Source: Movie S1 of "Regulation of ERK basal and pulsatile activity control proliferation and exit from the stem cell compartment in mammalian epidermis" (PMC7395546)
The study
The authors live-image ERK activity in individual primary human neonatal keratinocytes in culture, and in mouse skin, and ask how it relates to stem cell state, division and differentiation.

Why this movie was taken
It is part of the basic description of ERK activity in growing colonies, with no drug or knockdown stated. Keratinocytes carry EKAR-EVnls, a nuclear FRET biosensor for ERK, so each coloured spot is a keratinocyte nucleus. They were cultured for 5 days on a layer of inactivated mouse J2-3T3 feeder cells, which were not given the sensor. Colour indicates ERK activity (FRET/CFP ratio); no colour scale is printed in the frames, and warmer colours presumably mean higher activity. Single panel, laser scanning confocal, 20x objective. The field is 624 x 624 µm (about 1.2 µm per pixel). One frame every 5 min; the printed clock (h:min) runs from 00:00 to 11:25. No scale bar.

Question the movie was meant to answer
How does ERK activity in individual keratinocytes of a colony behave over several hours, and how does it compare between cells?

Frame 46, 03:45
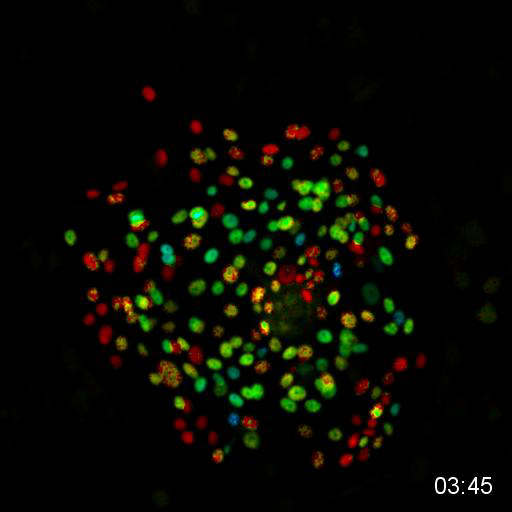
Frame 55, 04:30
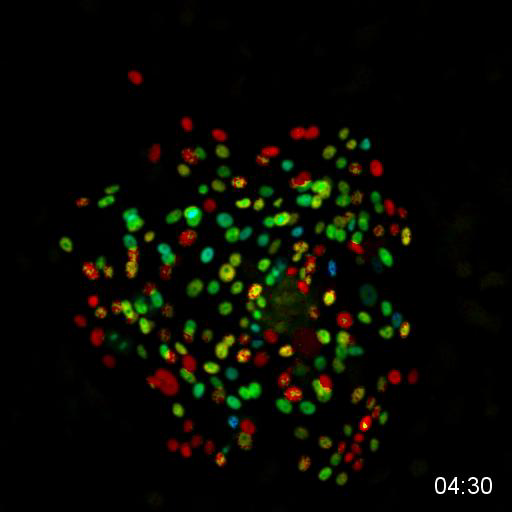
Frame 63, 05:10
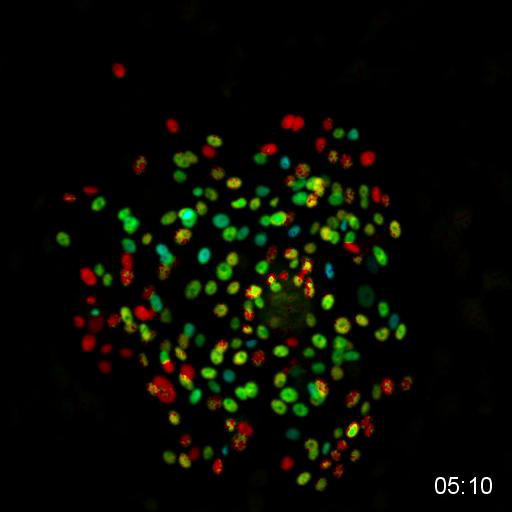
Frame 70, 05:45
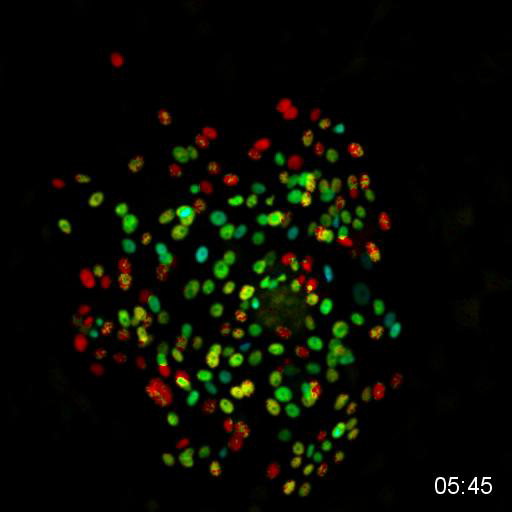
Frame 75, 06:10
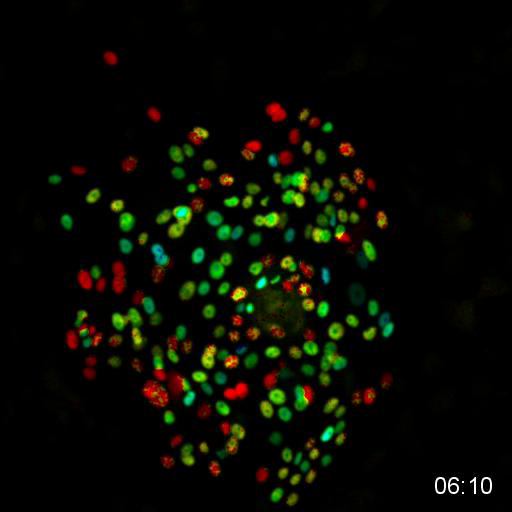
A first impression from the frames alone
A stereotyped mitotic square pulse in the ERK sensor: high while the sensor is dispersed, collapsing at daughter separation. Seen: a compact nucleus becomes an enlarged, dim, high-ratio body, stays high for mostly 20-30 min (extremes about 15 and 40), then turns mixed, diffuse and low within about 5-10 min, just as two small nuclei appear. Known: nuclear envelope breakdown frees nuclear proteins, and Cdk1 shares the S/T-P phosphorylation motif with ERK. Inference: a fixed-length plateau ending at daughter separation fits Cdk1 loss at anaphase better than the variable interphase pulses. With at least 25 divisions, uncorrected pulse counts would include a division artefact, unless ERK really is high in early mitosis.

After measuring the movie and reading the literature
Mitosis makes the ERK sensor flash high
In 32 dividing skin cells of one colony the ERK sensor read high for about 20 minutes and dropped as the daughters formed; the likely cause, untested here, is the mitotic enzyme Cdk1 acting on the sensor, a side effect already reported for such sensors.

What cannot be tested here comes first: no movie in this paper combines dividing cells with a MEK inhibitor, a Cdk1 inhibitor or a Cdk1-insensitive sensor. Which enzyme causes the effect is therefore inference.

What is seen: when a keratinocyte in this colony divides, the nuclear sensor spills into the cell, which becomes a large, faint, uniformly red body. In 32 divisions this stage lasted a median of 20 minutes (15-40), with 98% of sensor pixels red. It then collapsed within one or two 5-minute frames as daughters appeared. The divisions were found mainly by their redness, so a division without the plateau is not excluded. Interphase red episodes have the same mean length but much more spread (CV 1.48 against 0.26). Events occur from the first frame, not only from frame 43.

The rise often starts early: 76% of 29 nuclei were already red one frame before dispersal, against 33% of all nuclei. Dispersal alone therefore does not explain it. Nor does dimness: the same dispersed cell is green or cyan one to two frames later, though somewhat dimmer, and redness of ordinary nuclei does not follow brightness. The paper's non-phosphorylatable sensor showed almost no pulses, which favours phosphorylation if mitotic cells were tracked, but that mutation blocks Cdk1 and ERK alike.

The timing suits Cdk1, about 80% likely. In zebrafish carrying an ERK FRET biosensor, the signal at M-phase entry survived MEK inhibition, and later sensors were changed to remove a CDK1 response. Endogenous phospho-ERK is lost in mitotic cells of zebrafish embryos. Real mitotic ERK remains possible. The paper's own MEK-inhibitor plots do not help: traces are flat and heat maps show a few unexplained bright stretches.

In the text and figures I opened (Figs 1, 2, S1, S4), the paper neither aligns traces to mitosis nor mentions Cdk1. The effect on its pulse counts is small: about 1% here, about 4% at the day-3 division rate.

Afterwards daughters turn red again: 94% of 16 still-tracked daughters at 45-50 minutes. They were selected as non-red at 15 minutes and come from at most 11 of the 32 divisions. Reactivation in daughters is known from embryos, so this is a lead only.

The two other movies could not test any of this. The plateau is a clear example of a known sensor side effect.

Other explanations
Real ERK activity in early mitosis (about 15% as main cause): not excluded by this movie. Against, in other systems: MEK-inhibitor-resistant M-phase signal; endogenous phospho-ERK lost in mitotic cells of zebrafish embryos.
Optical, dilution or background effect of a dim dispersed cell (about 5%): against, the same cell turns green/cyan one to two frames later while still dispersed, although it is dimmer by then (0.20, 0.15 against 0.25); redness of ordinary nuclei does not depend on brightness (0.28-0.35 in the four brightness bins up to 0.6); the rise often starts before dispersal. The non-phosphorylatable EKAREV-TA-nls gave 0.003 pulses per hour, below the division rate here, but this counts only if mitotic cells stayed tracked and that culture divided at a similar rate. That mutant cannot separate Cdk1 from ERK.
Chance overlap with interphase pulses (under 1%): about 33% of nuclei are red at any time; a uniform red plateau in 32 divisions is unlikely by chance, even though detection favoured red bodies.
Repeated frames: none by frame difference.

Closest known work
Nearest: PMC6337290 (opened): transgenic ERK FRET biosensor in zebrafish blastula; signal rises at M-phase entry, low in other phases, and persists under MEK inhibitor; authors infer cyclin B/CDK1 and cite Aoki 2013 (not opened). Same effect, same kind of sensor. Left as new: human keratinocytes, the 20 min plateau length, and the daughter recovery time course.
PMC12616953 (opened): EKAREN4/5 corrected the CDK1 response of earlier EKARs in G2/M; original paper (Ponsioen 2021) not found and not opened.
PMC7615346 (opened): Cdk1 off-target response of ERK-KTR; with the corrected reporter Erk goes off just before mitosis and daughters reactivate with variable kinetics. Same daughter recovery in kind; other organism and reporter.
PMC4337632 (opened): ERK FRET sensor in mouse skin, ERK spread events linked to G2/M; no mitotic sensor effect in passages read.
PMC10257726 (opened): EKAREV-NLS in mouse stem cells; sister cells not synchronised; no mitotic plateau in passages read.
PMC12706509 (opened): lists EKAREN5 among ERK probes of improved sensitivity and specificity.

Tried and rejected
Detection of dim red bodies alone gave mainly ordinary red nuclei; 59 candidates were reviewed by eye and many rejected. The colour-blind detector returned 148 short tracks, many feeder or dim differentiated nuclei, not all inspected, so a division without a plateau is not excluded. 'Longer than an interphase pulse' was rejected: equal means. 'Dim signal reads red' was rejected. Strong distortion of the paper's pulse counts was rejected on frequency. Sister synchrony: 9 informative pairs, first red within 2 frames of each other in 8 and 8 frames apart in 1; not claimed, because tracks can swap or break. Search for post-mitotic ERK pulses gave no direct match.

